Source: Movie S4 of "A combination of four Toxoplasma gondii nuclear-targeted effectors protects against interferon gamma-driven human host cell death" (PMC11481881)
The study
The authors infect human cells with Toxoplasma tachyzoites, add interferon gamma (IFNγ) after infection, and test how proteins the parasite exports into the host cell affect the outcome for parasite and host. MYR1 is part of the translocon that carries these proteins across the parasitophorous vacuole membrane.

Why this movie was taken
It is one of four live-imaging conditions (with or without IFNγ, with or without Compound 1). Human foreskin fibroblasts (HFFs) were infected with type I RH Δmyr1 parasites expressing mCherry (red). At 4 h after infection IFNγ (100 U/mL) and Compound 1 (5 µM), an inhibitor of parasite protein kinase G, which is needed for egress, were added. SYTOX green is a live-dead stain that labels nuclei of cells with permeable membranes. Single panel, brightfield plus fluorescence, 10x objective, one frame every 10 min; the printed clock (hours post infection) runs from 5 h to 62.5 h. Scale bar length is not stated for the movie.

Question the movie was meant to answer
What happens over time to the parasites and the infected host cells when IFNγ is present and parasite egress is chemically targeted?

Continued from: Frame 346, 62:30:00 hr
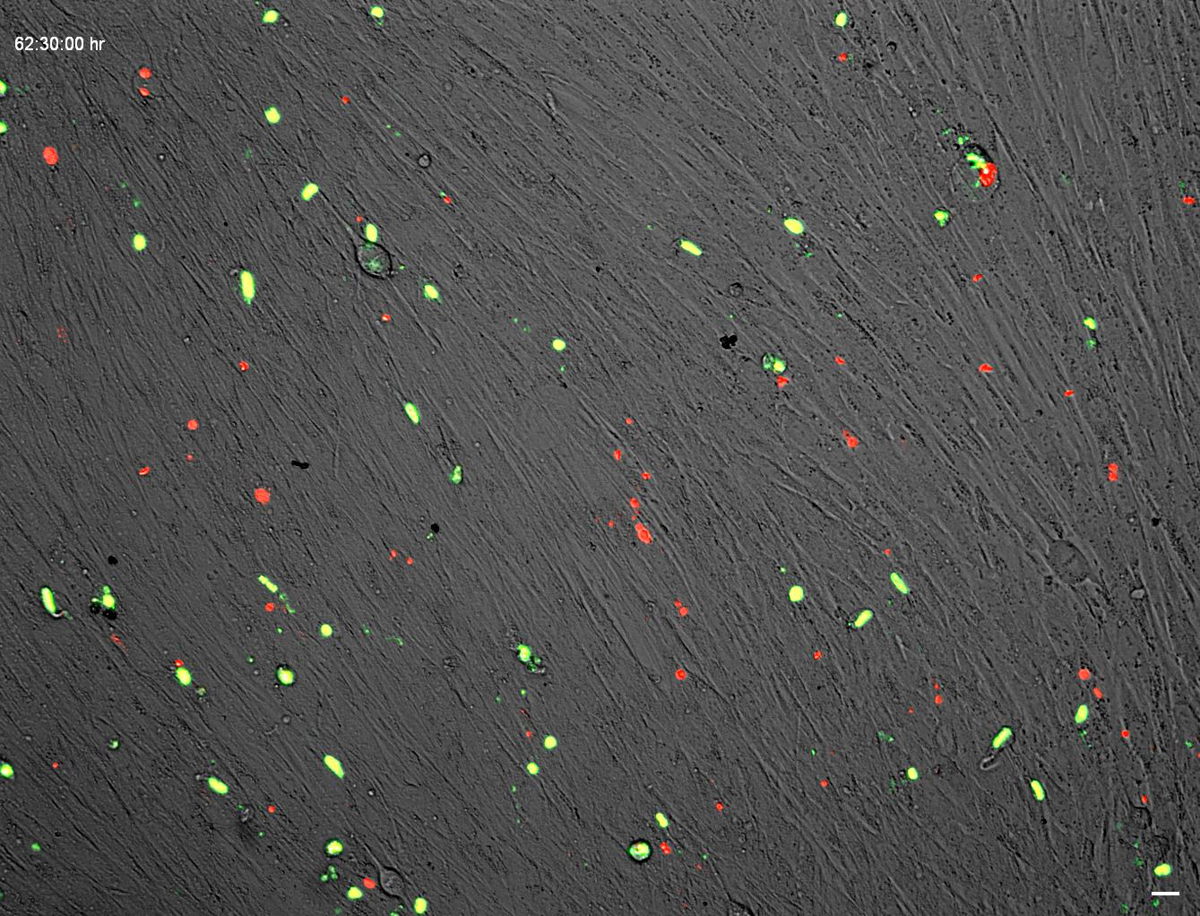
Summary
Human fibroblasts hosting Δmyr1 *Toxoplasma* mostly contain parasite growth or die one by one, while the surrounding sheet survives. At 5 h, about 105 small mCherry bodies lie in spread, SYTOX-negative hosts. Vacuoles enlarge unevenly under IFNγ and Compound 1 until total mCherry area peaks at about 26 h, more than three times its start; it then falls almost back to the starting level, and about half as many bodies remain at 62:30. Host nuclei first admit SYTOX faintly at 13:00 and clearly by 13:40. About 11 are stained by 23:30, and death runs near two hosts per hour until roughly 31 h, then slows, reaching about 40. Most dying hosts contract, then leak and often balloon, with parasites clumped beside the nucleus. Others leak while still spread, and there parasites often lose mCherry at about the same time or just before. A host with a large vacuole still collapses at 58:30 and leaks by 60:00. IFNγ signalling unchecked by exported effectors probably promotes death and parasite loss, but this movie shows no signalling.

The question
Largely answered for parasite spread. With IFNγ and Compound 1, scattered fibroblasts die (compare 5:00, 23:30 and 36:30), their parasites stay in place or vanish, and no reinvasion wave follows (62:30). The clearest host is seen from 58:20 to 60:10, collapsing and lysing around a vacuole that keeps its mCherry. In the companion movie with IFNγ alone, vacuoles burst and scatter parasites from about 17 h, and over 100 nuclei are stained by 23 h; with Compound 1 alone, mCherry keeps rising to about 50 h and almost no host dies before 36 h. Compound 1 therefore prevents visible spread and most host death, while IFNγ adds an egress-independent toll on hosts and parasites. Each condition is one field; early exit of a few parasites could be missed at 10-minute intervals. Assigning effects to MYR1 loss requires MYR1-expressing parasites.

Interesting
1. Hosts die by two routes. Roughly 23 contract first, 20 minutes to about two and a half hours before leaking; about 15 leak while spread. This could mean distinct death pathways or different triggers. The difference is fairly certain, its cause unknown. Caspase and RIPK3/MLKL inhibitors or knockouts, with a caspase reporter and faster imaging, would test it.

2. Parasites can fail before their host. At 45:30 mCherry fills the host cell and nucleus ten minutes before SYTOX enters, and at 13:50 a parasite vanishes just before its host leaks. Vacuole disruption may trigger these deaths, as shown for IFNγ-treated mouse cells [PMC2629126]. The order is clear in these two cases, the mechanism speculative. A vacuole-membrane marker, a host cytosolic reporter and GBP knockouts would test it.

3. Fibroblasts without visible mCherry divide among the dead cells despite IFNγ: two that round at 58:00 show plate-like bars and become paired daughters at 58:30. Mitosis is nearly certain, a link to neighbour death speculative. H2B imaging or EdU labelling, mapped against SYTOX-positive neighbours and compared with uninfected wells, would test it.

